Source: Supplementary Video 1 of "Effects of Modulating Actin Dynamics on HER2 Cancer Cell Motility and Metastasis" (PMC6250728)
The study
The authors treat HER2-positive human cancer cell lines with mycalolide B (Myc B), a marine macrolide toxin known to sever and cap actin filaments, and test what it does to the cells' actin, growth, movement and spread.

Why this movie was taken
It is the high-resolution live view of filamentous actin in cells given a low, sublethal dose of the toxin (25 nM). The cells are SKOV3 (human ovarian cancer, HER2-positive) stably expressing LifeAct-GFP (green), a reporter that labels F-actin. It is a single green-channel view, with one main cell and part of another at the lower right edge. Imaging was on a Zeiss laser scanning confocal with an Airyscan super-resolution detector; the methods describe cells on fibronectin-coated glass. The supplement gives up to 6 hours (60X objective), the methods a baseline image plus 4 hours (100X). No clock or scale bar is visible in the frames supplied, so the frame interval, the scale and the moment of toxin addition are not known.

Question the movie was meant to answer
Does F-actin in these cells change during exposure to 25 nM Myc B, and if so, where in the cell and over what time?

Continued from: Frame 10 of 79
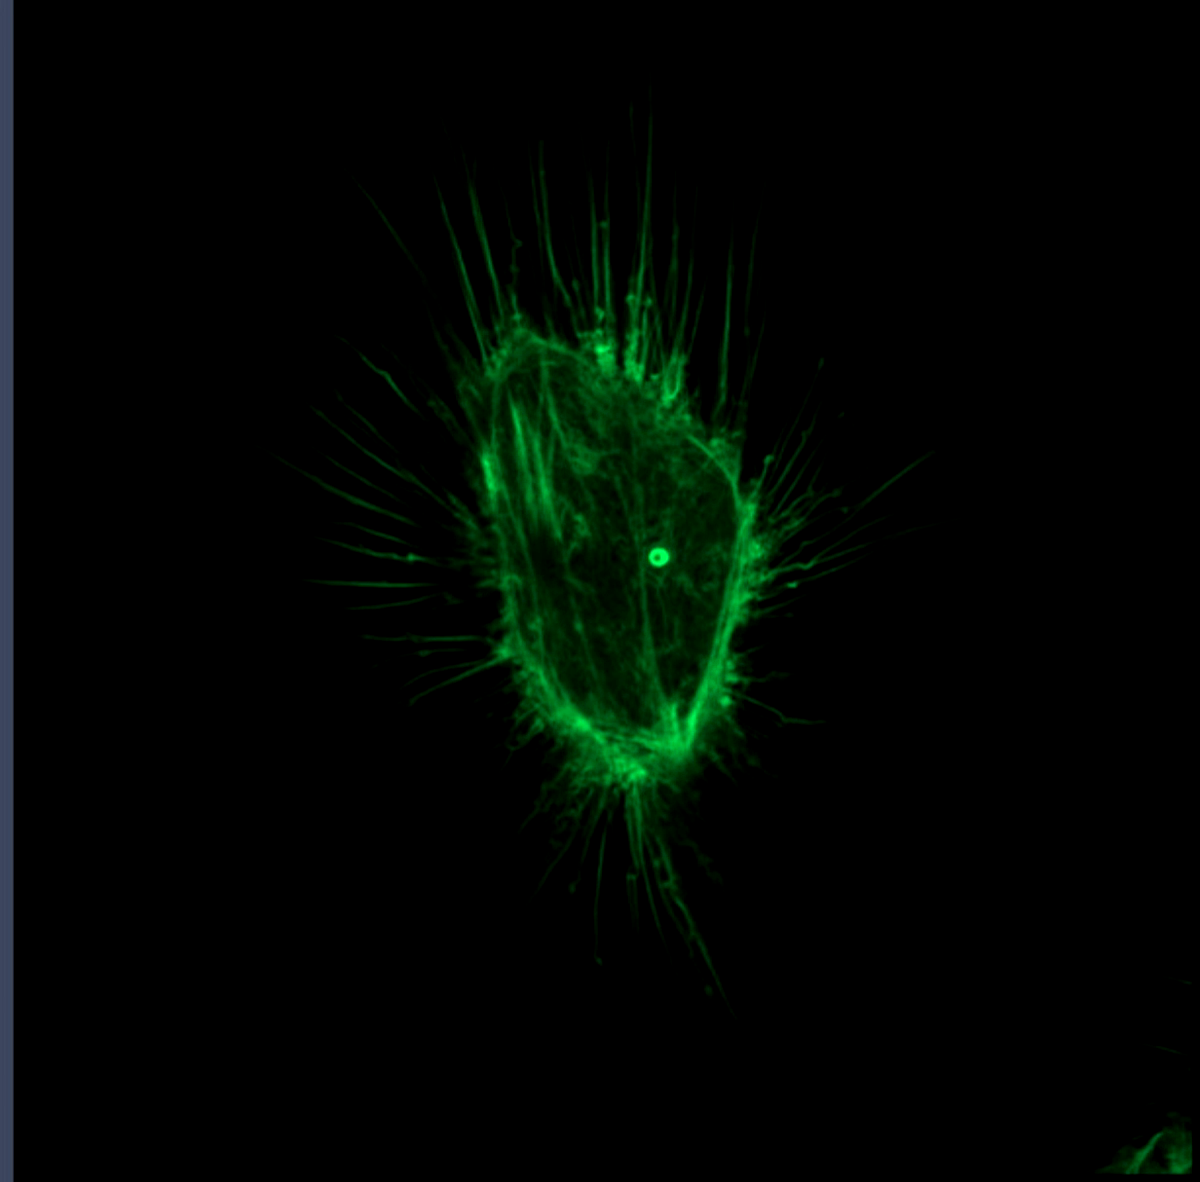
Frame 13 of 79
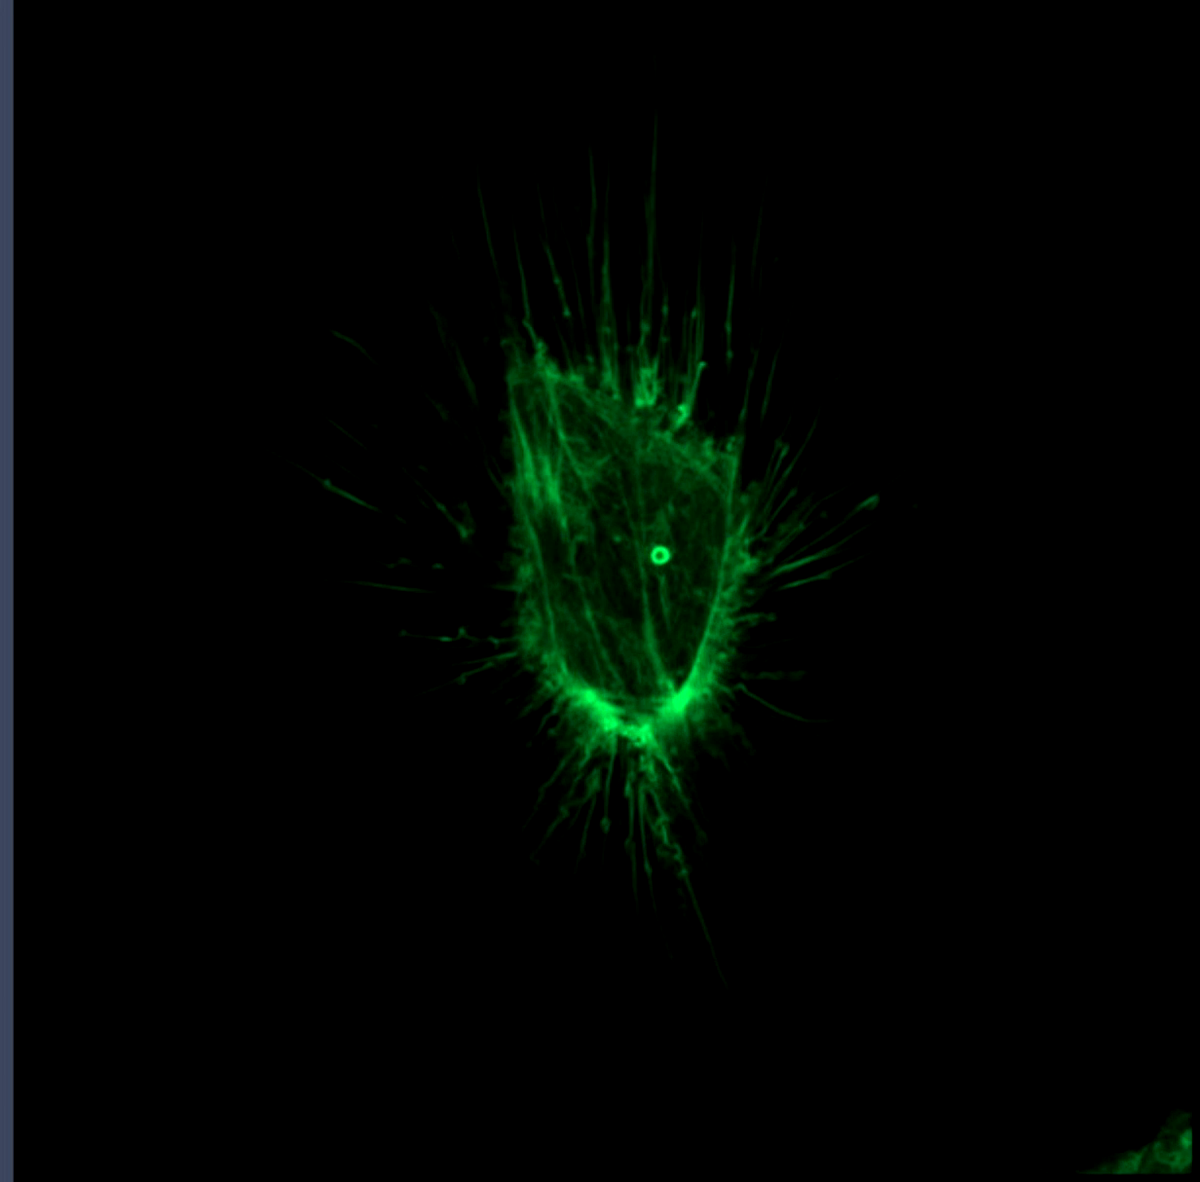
The cell keeps contracting, and the threads tying it to its surroundings are now losing continuous F-actin. Beside the flank opposite the weakened one, long threads thin first, then break into separate pieces and beads as the margin pulls away. Many broad-pole threads also become gapped and beaded. Severing with poor regrowth would do this, but so would mechanical breakage of retraction fibres; since LifeAct reports only F-actin, a membrane tether may still bridge the gaps.

The cell body rearranges its bundles more than it loses them. At the narrow pole, the crosswise bundle and two foci condense into a brighter crescent, probably filaments drawn together by myosin, and the inner bundles reaching it sharpen. The weakened flank's bundle thins to a slender arc. On the opposite flank the edge patch merges with inner bundles, and F-actin again runs along most of its length.

The neighbour loses its distinct curved bundle, though focus could contribute.

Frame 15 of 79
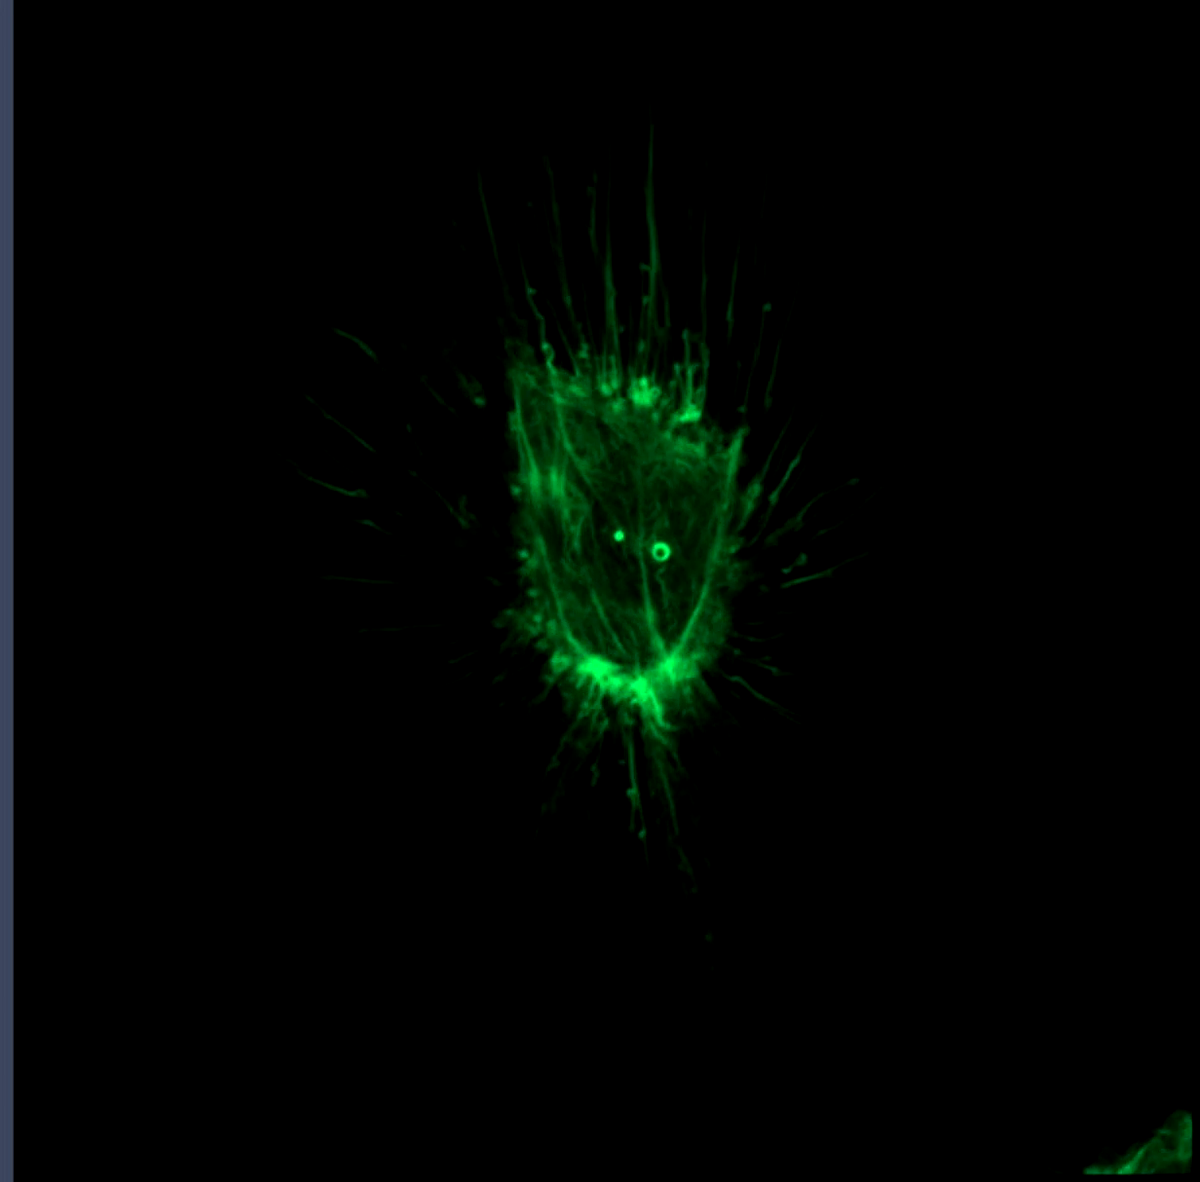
The cell is now shortening mainly from its narrow pole, with the broad pole's corners almost fixed. The F-actin crescent moves inward at each step and breaks into uneven clumps. Many threads below it shorten or fade, including the long one, which leaves only faint fragments. Myosin is probably still pulling on bundles anchored better at the broad pole, while adhesions at the narrow pole yield.

F-actin is also becoming coarser at the cell edge. Knob-like clumps thicken at the broad-pole thread bases and along the flank opposite the weakened one, while the bundle crossing the broad pole dissolves into patchy meshwork. Clumping fits severed, capped filaments being swept together, but membrane folding or small blebs on a shrinking edge could look similar. The weakened flank's arc dims toward the narrow pole, and a thin strand below the ring buckles, suggesting it has gone slack.

Beside the ring, a new F-actin focus appears and brightens over both steps. It may be actin around a small vesicle, a podosome-like core or an aggregate; focus could contribute.

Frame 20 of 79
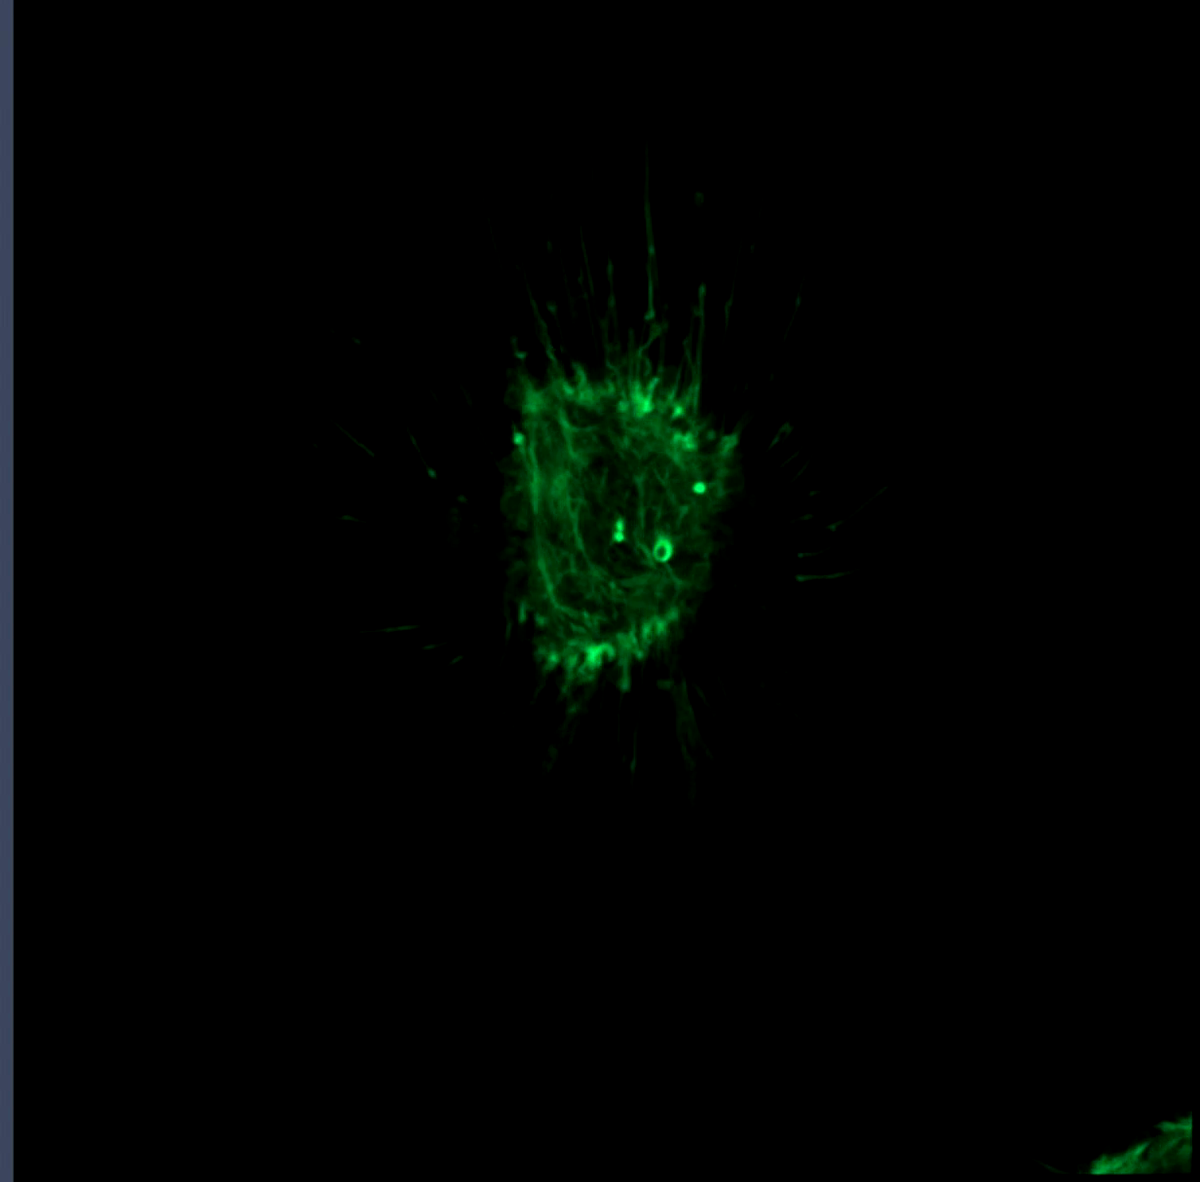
The cell is now losing stress fibres, not just rearranging them. The weakened flank's arc thins steadily, then disappears as a continuous bundle, and the straight bundle past the ring fades to short pieces. The ring stays sharp and the opposite flank keeps a long bundle, so defocus alone is unlikely to explain the loss. Severing with poor barbed-end repair fits well, but myosin-driven disassembly after adhesions release is also possible.

At the narrow pole, the F-actin crescent first compacts, then breaks into short clumps, while a curved meshwork appears above it. Without straight bundles linking the poles, tension probably spreads through this weaker cortex. The cell still shrinks strongly, losing almost a third of its spread area, and many outer threads fade to fragments. The first small blebs also appear: dim, rounded lobes with little F-actin bulge from the weakened flank by frame 17 and from both flanks by frame 20, a sign that the cortex no longer holds the membrane everywhere.

Meanwhile, compact F-actin accumulates: the focus beside the ring elongates and becomes two, the ring gains a cap, and another focus appears near the weakened flank and persists. These may be aggregates of displaced filaments or actin on vesicles; LifeAct alone cannot distinguish them.

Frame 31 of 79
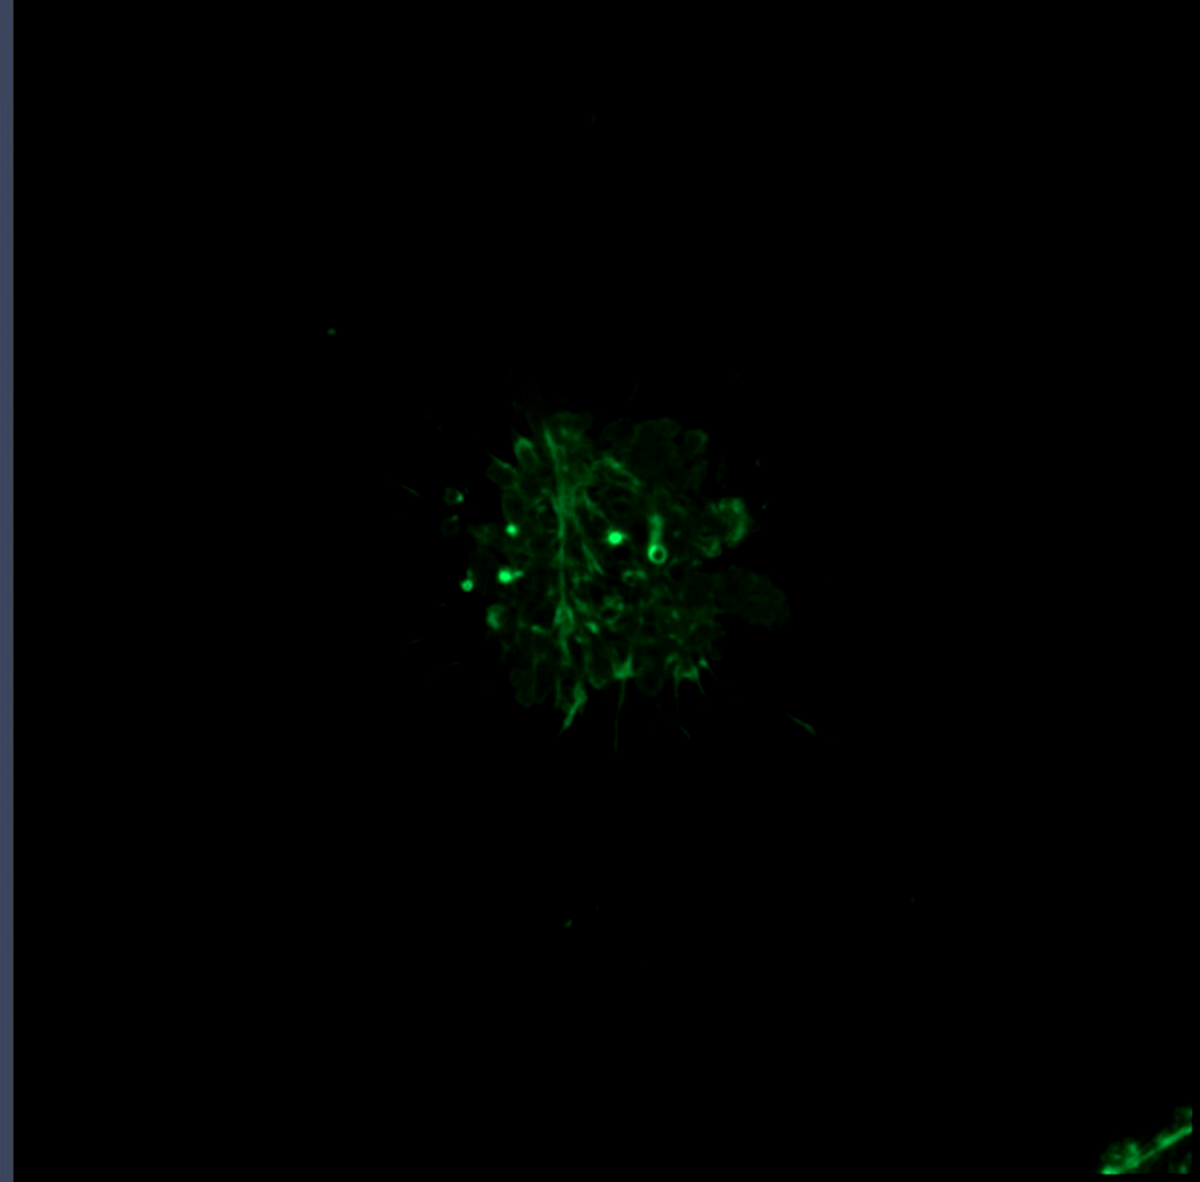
The cell reaches its smallest spread area, about a fifth of that at frame 1, near frame 27, then its outline begins to widen again as blebs crowd the margin. The dim lobes already present at frame 20 enlarge beside the broad pole, spread along both flanks, and now occupy most of the edge, while nearly all outer threads disappear. The probable cause is myosin-generated pressure pushing membrane out where a damaged cortex is weak or detached. Some lobes have distinct F-actin rims, as when a cortex re-forms inside a bleb in other cells [PMC4632591]; others are dim, with little F-actin. Toxin severing fits, but apoptosis or loss of adhesion can also cause blebbing.

At the narrow pole, the clumps gather into a few bright foci, probably the last anchors, then disperse. The opposite flank's bundle lies farther inside; it fades near frame 27, then by frame 31 is a straight, brighter bundle crossing most of the shrunken body, joined by converging strands. Tension can apparently still be carried along one contractile remnant, though focus may add to the sharpening.

The ring gains a tail, perhaps actin on a vesicle. The focus near the weakened flank is lost, while new ones form near the opposite flank. The neighbour keeps a straight bundle but also develops rounded lobes, favouring a shared cause.

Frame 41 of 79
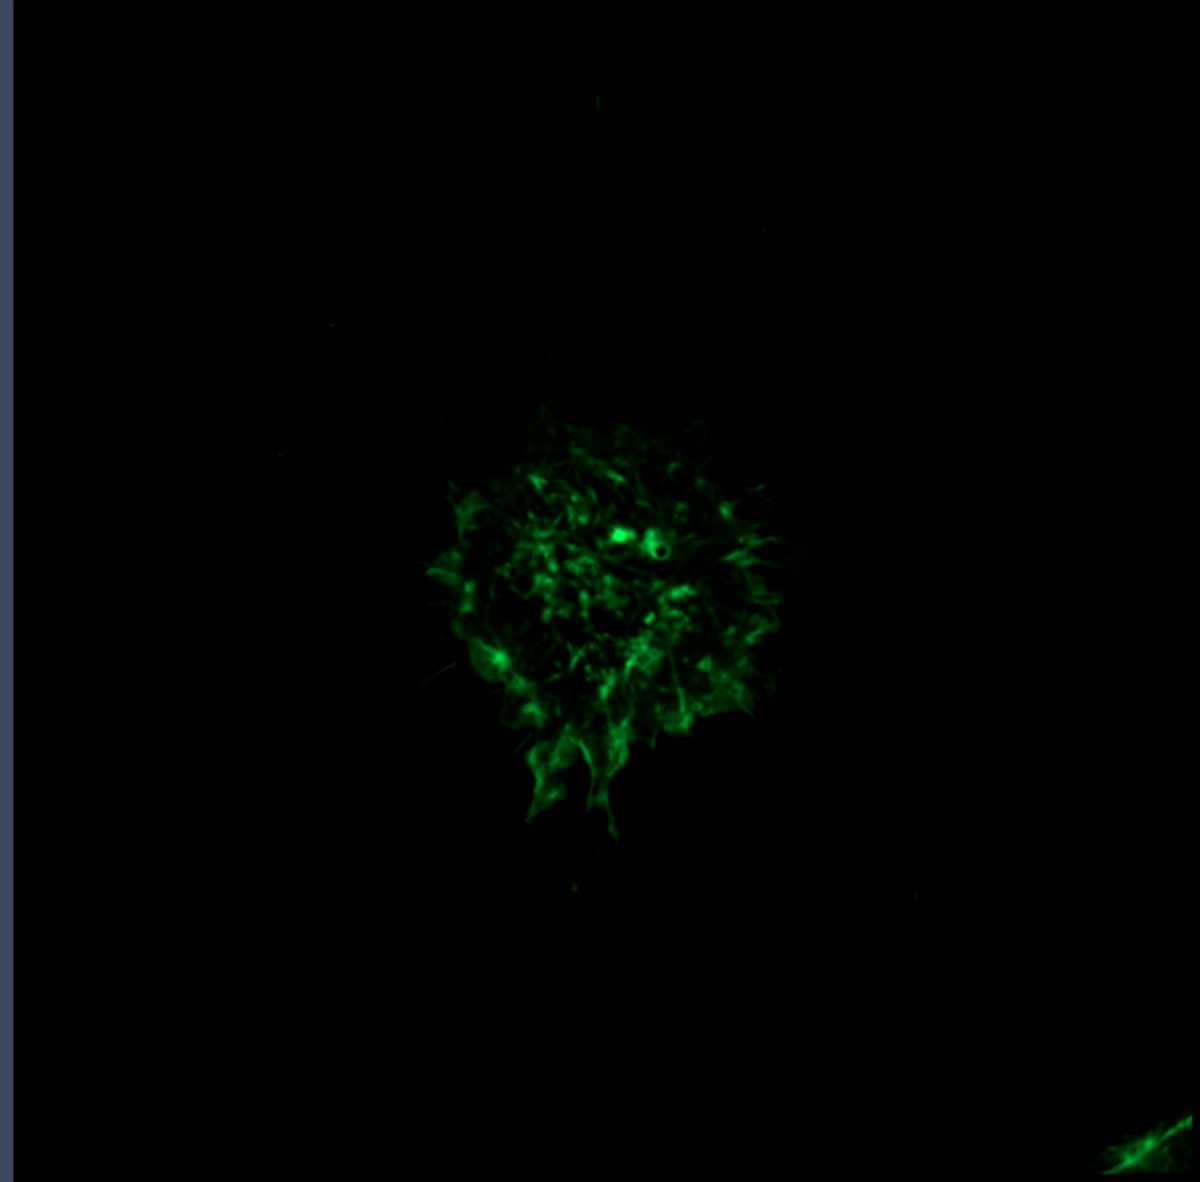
The cell loses its last long stress fibre, yet its outline keeps widening, by roughly 40% in area since frame 31. The opposite flank's bundle stays straight until frame 34, then fragments from its narrow-pole end; by now its broad-pole end is gone too, and the interior holds short, randomly oriented F-actin pieces. Severing with poor reannealing could leave such debris, though loss of tension can also dismantle bundles.

Meanwhile rounded blebs come and go, then largely give way to pointed, actin-rich protrusions around much of the margin. At the narrow pole, two branching, web-like extensions lengthen steadily, so the cell can probably still polymerise actin and perhaps make new adhesions. The widening that began with blebs is thus becoming actin-supported spreading, which makes my apoptosis alternative less likely and suggests that barbed-end capping is incomplete at this dose, or easing.

The ring's tail shortens into a clump as the nearby focus persists. The neighbour keeps its straight bundle while its lobes become a finer, spiky meshwork, so bundle loss is not uniform between cells.

